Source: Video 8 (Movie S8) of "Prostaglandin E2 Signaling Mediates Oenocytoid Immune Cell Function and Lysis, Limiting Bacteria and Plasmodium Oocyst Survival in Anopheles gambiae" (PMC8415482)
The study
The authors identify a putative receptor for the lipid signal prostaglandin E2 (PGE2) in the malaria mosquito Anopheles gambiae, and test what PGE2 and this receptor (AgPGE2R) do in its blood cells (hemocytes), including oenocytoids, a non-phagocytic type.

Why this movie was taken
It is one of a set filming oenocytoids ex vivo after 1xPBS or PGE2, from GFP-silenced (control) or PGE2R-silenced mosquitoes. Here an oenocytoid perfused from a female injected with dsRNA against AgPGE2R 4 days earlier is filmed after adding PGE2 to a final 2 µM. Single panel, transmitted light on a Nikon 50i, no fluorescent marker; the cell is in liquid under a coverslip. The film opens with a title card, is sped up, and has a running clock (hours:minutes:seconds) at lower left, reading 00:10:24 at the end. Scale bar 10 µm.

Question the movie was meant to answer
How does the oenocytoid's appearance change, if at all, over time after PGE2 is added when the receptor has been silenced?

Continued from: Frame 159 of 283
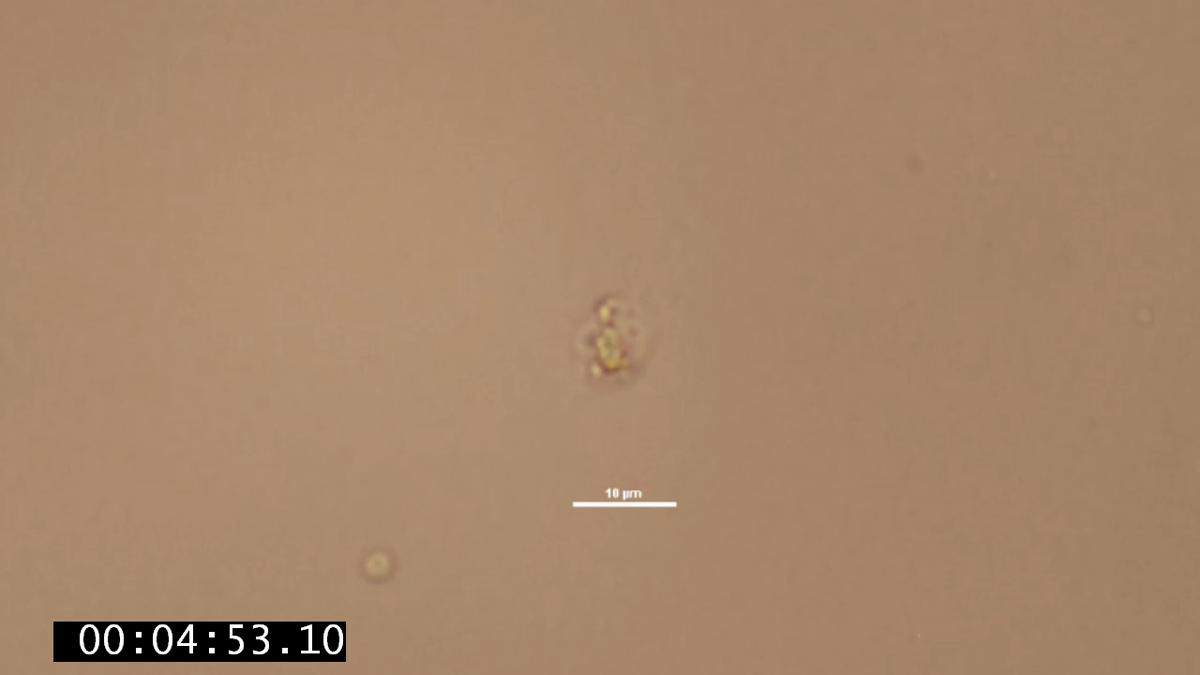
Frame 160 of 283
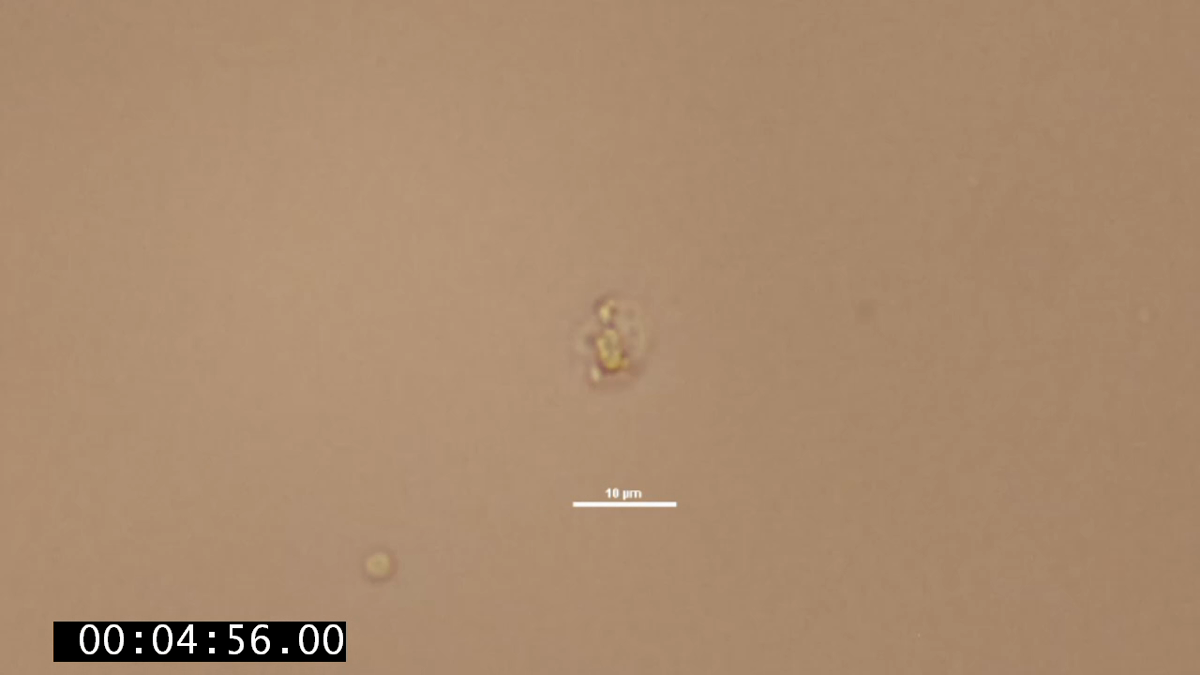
The oenocytoid did not visibly progress in these 3 seconds (4 min 53 s to 4 min 56 s). Its peripheral cytoplasm stays almost as pale as the medium, and the rim remains faint while the separate particle keeps a clear edge, so the loss of contrast has not reversed as the earlier focus dip did. That slightly strengthens the reading that the cell itself has changed, though one extra frame is weak support.

The refractile bodies keep their irregular column, with only small contrast differences in the smaller ones. They are probably still held together by remaining cytoplasm or cytoskeleton, since the faint specks in the surrounding fluid shift or fade while the column stays put. If the membrane has become leaky, soluble protein may be escaping while these bodies remain, but no cloud or rupture is visible. The interval cannot separate residual AgPGE2R signalling from ex vivo stress.

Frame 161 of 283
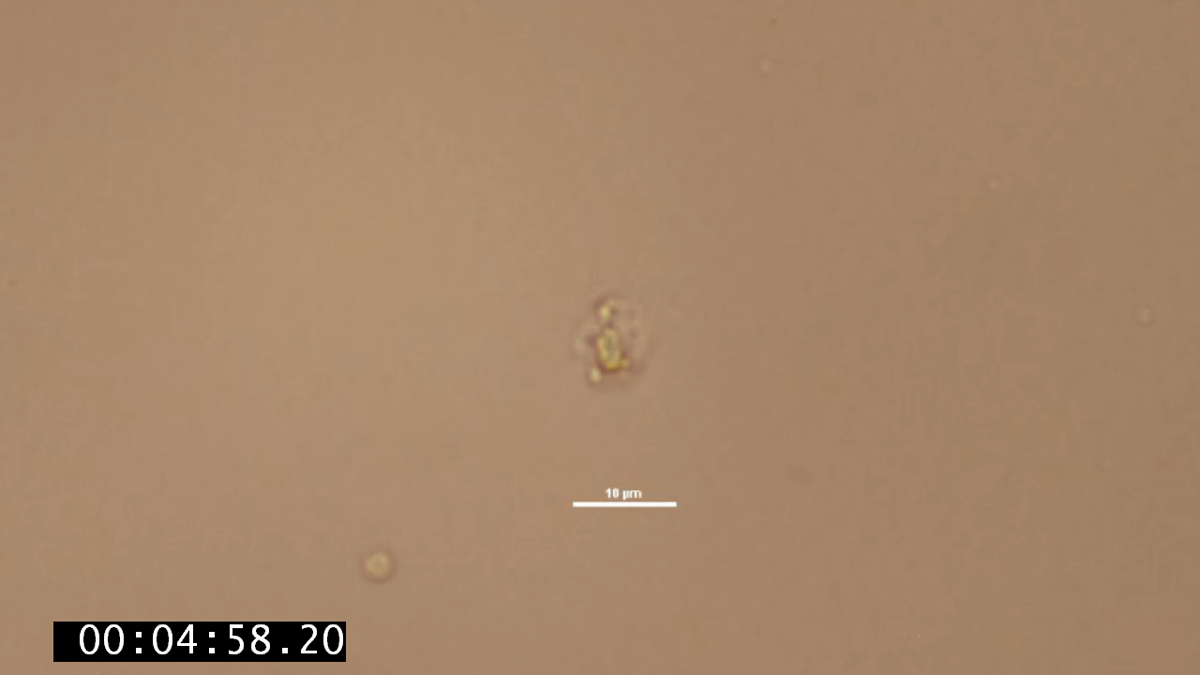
The oenocytoid did not visibly progress in these 2 seconds (4 min 56 s to 4 min 58 s). Its refractile bodies keep the same irregular column, and its peripheral cytoplasm and rim remain nearly as pale as the medium. The rim looks a touch weaker on the flank beside the column, but no more than the usual flicker between frames, so I do not count it as further loss.

The clearest differences are faint specks in the fluid well away from the cell, which sharpen, fade or appear. They are probably drifting in and out of focus, and nothing links them to material released by the cell. The bodies' fixed arrangement still suggests that cytoplasm or cytoskeleton is holding them, even if soluble protein has been diluted or lost. The slow change in the cell has therefore neither reversed nor ended in a visible rupture, and its cause remains open.

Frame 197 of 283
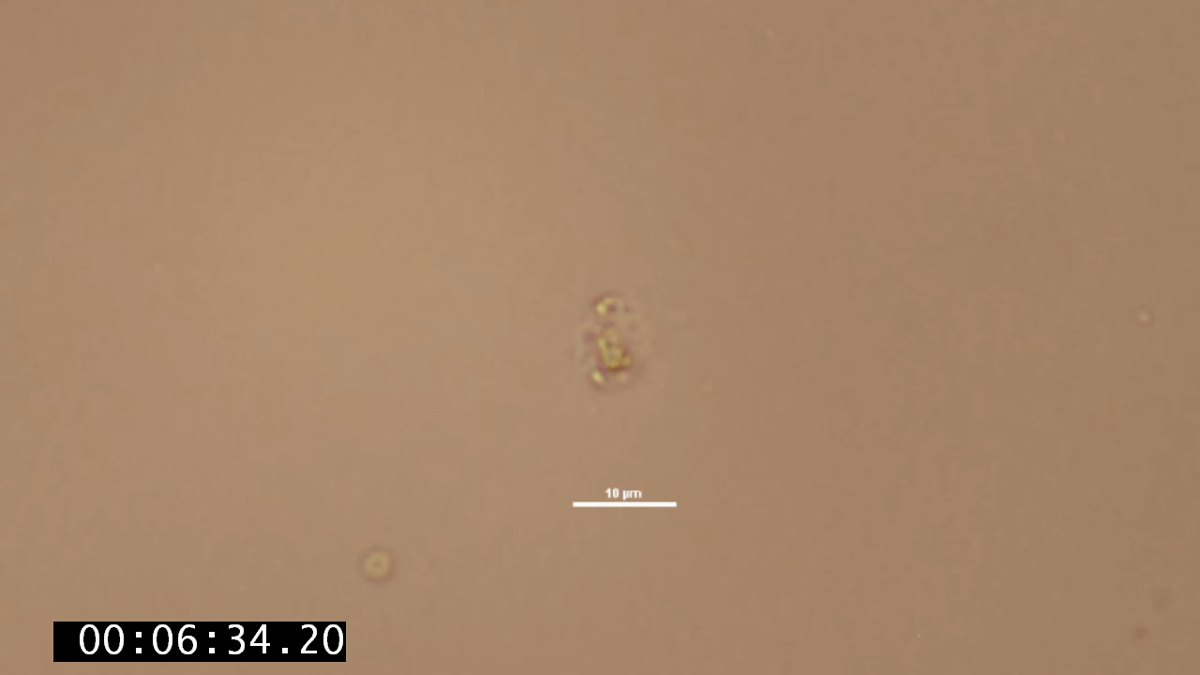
The oenocytoid has not recovered its optical density, and what remains of it is slowly loosening without a burst. From 4 min 58 s to 6 min 34 s the rim is already almost gone on the flank opposite the weak one and changes little more, while the pale lobe on the weak flank loses its bright border and fades. The separate particle still shows its ring-like detail at the end, so focus drift is a poor explanation, and a real loss or dilution of cytoplasm is favoured, although flattening remains possible.

The refractile bodies persist but spread a little: the two end bodies go from about 6.2 to 6.7 µm apart, while the faint outer limit stays near 10 µm. The uppermost group has opened into an arc around a darker centre, a paler gap lies below it, and a second small body now shows beside the one at the lower edge. Thinning cytoplasm between the bodies could let them separate and become visible one by one, yet whatever still anchors them has not let them scatter. With no expelled cloud, gradual leakage through a permeable membrane fits better than sudden rupture, but is unproven. Silencing has not kept this cell unchanged; whether it slowed a PGE2 response needs the control films.

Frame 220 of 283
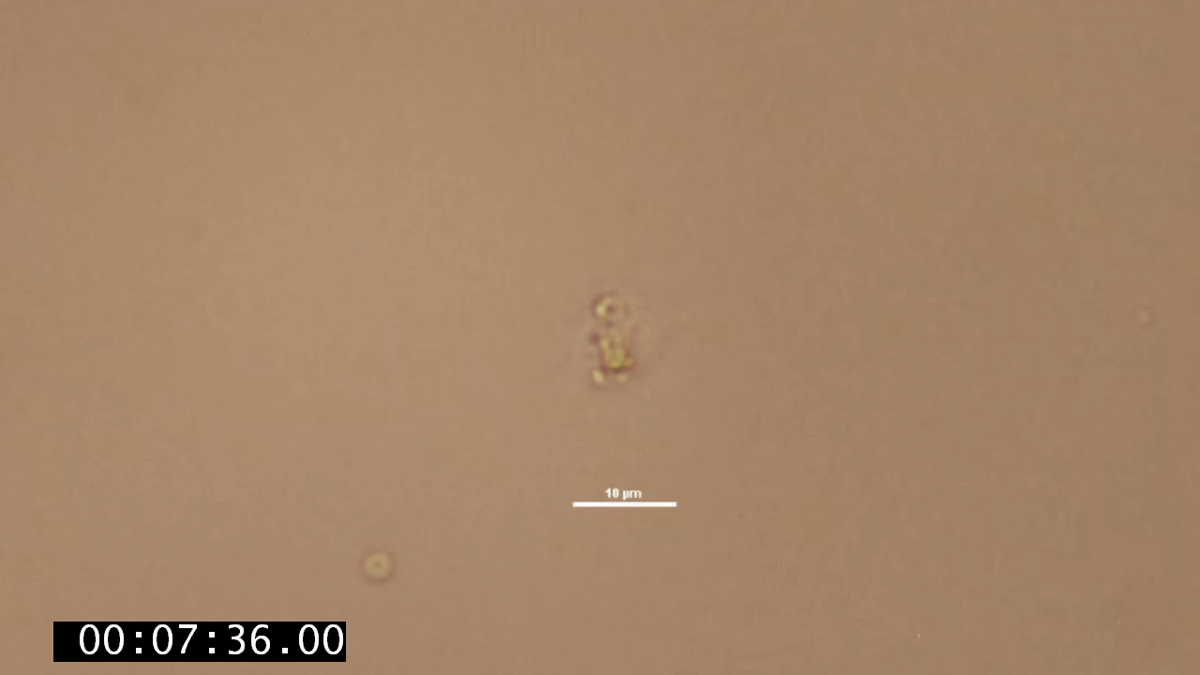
The oenocytoid stays in its low-density state through 7 min 36 s, with no visible burst, swelling or recovery. Its refractile bodies keep nearly the same column, about 8 to 9 µm long, with the uppermost group still set apart by a paler gap and still arranged as an arc or ring around a darker centre, so this clumping has not gone on to scattering. The two end bodies hold their spacing, ending the slow separation seen before. A refocus near 7 min 25 s blurs the cell's bodies and removes the particle's central detail, then mostly reverses, so the slight softening at the end is not secure.

The change is therefore probably slowing towards a plateau. If soluble protein has leaked out, most of the loss may already be over, leaving denser bodies held by residual cytoskeleton or membrane, or stuck to one another or the glass. Their persistence no longer shows that the cell is intact. Whether incomplete silencing or ex vivo stress caused this remains open.

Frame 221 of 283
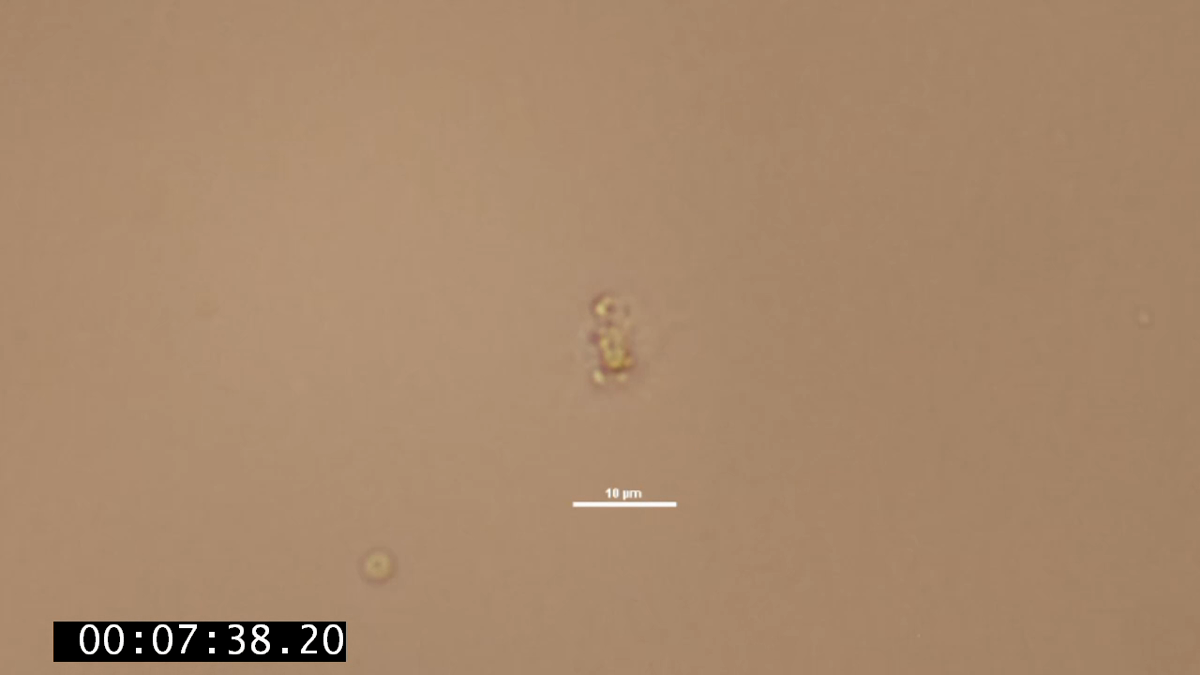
The oenocytoid did not visibly progress in these 2 seconds (7 min 36 s to 7 min 38 s). Its refractile bodies keep the same column, with the same overall length and the uppermost group still set slightly apart, and the remnant of peripheral cytoplasm stays almost as pale as the medium. No burst, swelling or released material appears.

The uppermost group looks slightly less closed, but the separate particle's central detail also changes and the whole field brightens, so that flicker is probably focus. Its basic form, bright material curved around a darker centre, has lasted for minutes and could be a vesicle or a cluster of bodies.

The cell is still consistent with a plateau: if soluble protein has leaked out, what remains is probably dense material held by residual cytoskeleton, membrane or adhesion. So short an interval cannot confirm that the loss has stopped, or separate residual AgPGE2R signalling from ex vivo stress.

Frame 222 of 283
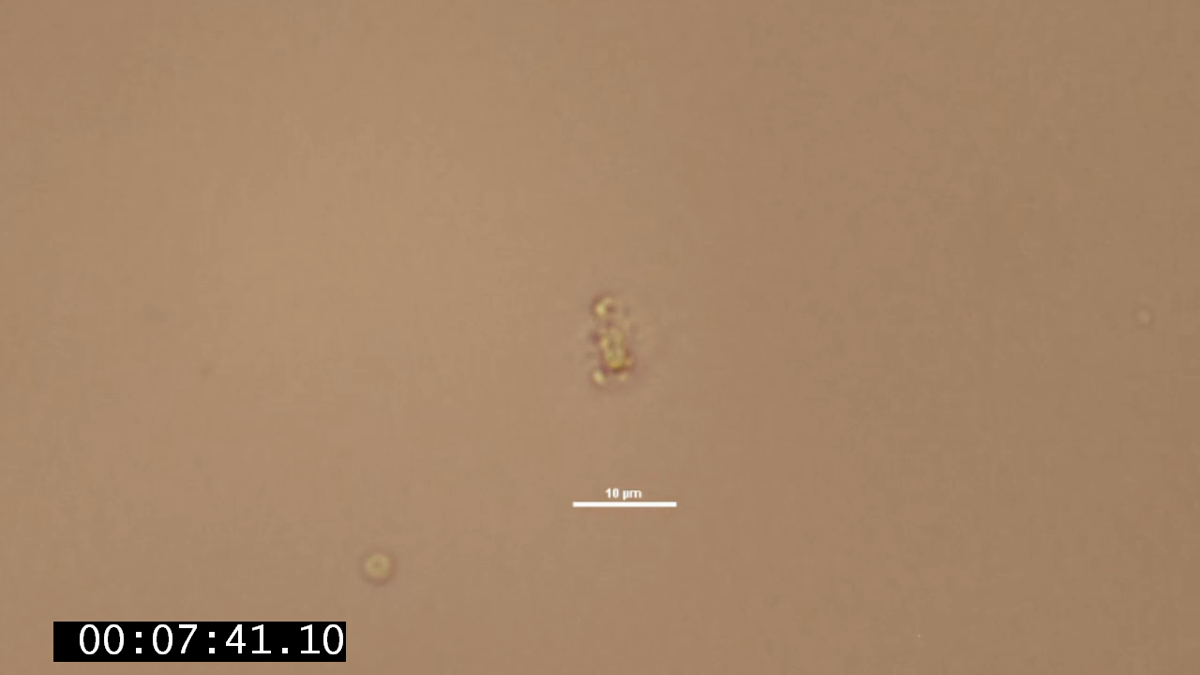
The oenocytoid did not visibly progress in these 3 seconds (7 min 38 s to 7 min 41 s). Its refractile bodies keep the same column, with the uppermost group still slightly apart, and its peripheral cytoplasm remains almost as pale as the medium. A few small bodies and the faint remnant beside the column look a little softer, but the separate particle also loses some central detail, so this is probably focus rather than further loss from the cell.

The largest differences lie in the fluid well away from the cell, where faint specks appear or shift. They are probably drifting through focus, and nothing ties them to released contents. That the column stays put while the specks move still suggests its bodies are held by residual cytoskeleton, membrane or adhesion to the glass. The plateau reading stands, and the cause of the earlier density loss remains unresolved.

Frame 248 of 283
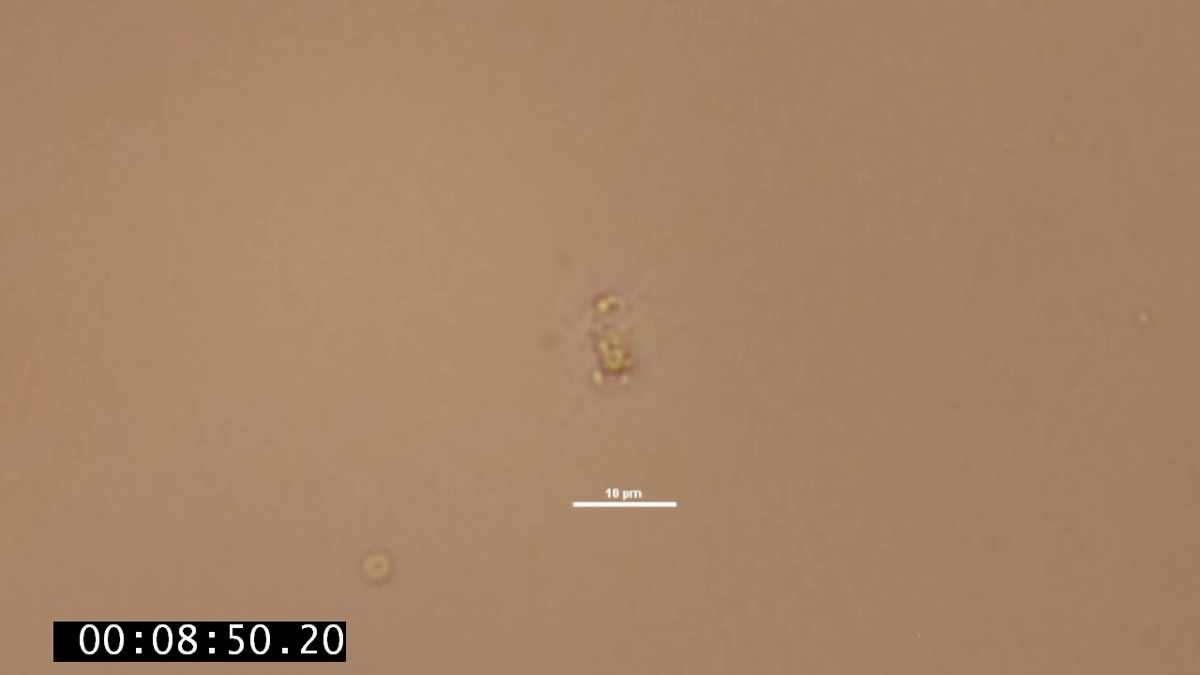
The oenocytoid mostly holds its low-density state from 7 min 41 s to 8 min 50 s, with no rupture or recovery, but what remains of it becomes slightly more divided. The two end bodies drift a little farther apart, from about 6.6 to 7.0 µm, and in the last frames the material between the uppermost group and the main lower clump fades, so the gap looks wider. The separate particle keeps its ring-like detail, so a large focus shift is unlikely, but a small one could dim bodies at a slightly different depth. If real, the change is slow loss or thinning of material between clumps that are still anchored, making the plateau less complete than I suggested.

Two faint specks beside the cell at the end are not evidence of release, because similar specks come and go elsewhere in the fluid. Residual AgPGE2R signalling and ex vivo stress both remain possible.

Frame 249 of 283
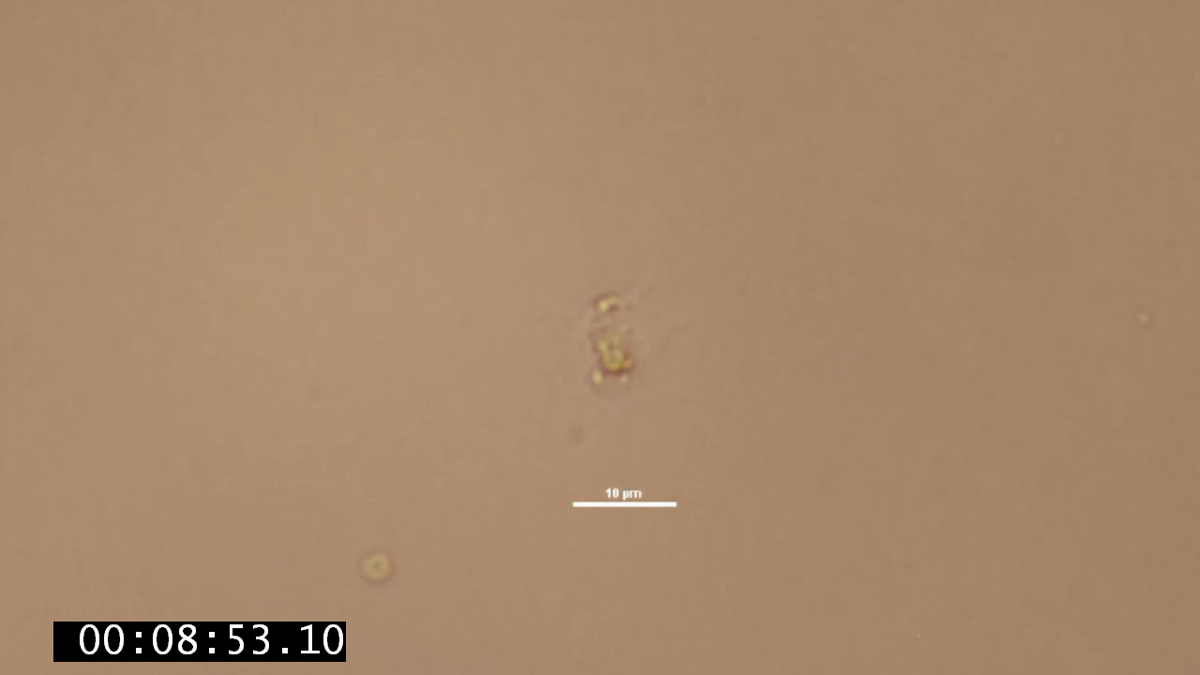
The oenocytoid did not visibly progress in these 3 seconds (8 min 50 s to 8 min 53 s). Its uppermost group and main lower clump stay in place, and the paler gap between them persists. That slightly supports a lasting separation, though one more frame cannot exclude a focus effect. The last trace of peripheral cytoplasm around the lower clump looks fainter, but the separate particle also softens a little, so I do not count it as further loss.

The nearer of the two specks beside the cell has probably moved on to lie just below it, which would be a drift of about 4 µm per second, while the other is not clearly seen. This fits material carried past in the medium rather than contents released by the cell. The clumps remain fixed as the specks pass, so they are probably still held by residual cytoskeleton, membrane or adhesion to the glass. The cause of the earlier density loss remains unresolved.

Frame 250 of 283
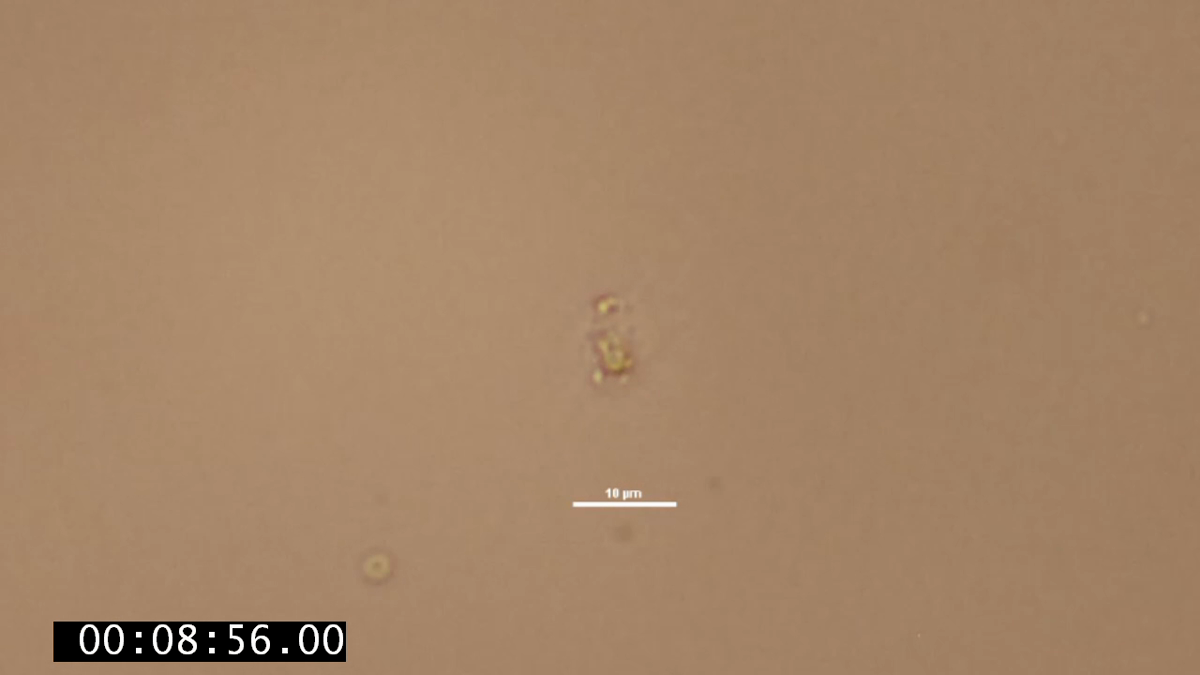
The oenocytoid did not visibly progress in these 3 seconds (8 min 53 s to 8 min 56 s). Its uppermost group and main lower clump keep their places and spacing, with the paler gap and a few faint bodies still between them, and the peripheral cytoplasm stays almost as pale as the medium. The bodies' edges look slightly crisper, but the separate particle's centre also sharpens a little, so this is probably focus rather than the cell regaining density.

The gap has now lasted through three successive frames despite these small focus changes, which modestly favours a real separation within the remnant. The speck that lay below the cell has moved farther along the same line, with a second one beside it, so both are probably being carried past by slow flow under the coverslip rather than released by the cell. Residual cytoskeleton, membrane or adhesion to the glass probably still anchors the clumps, and the interval adds nothing on whether residual AgPGE2R signalling or ex vivo stress caused the earlier loss.

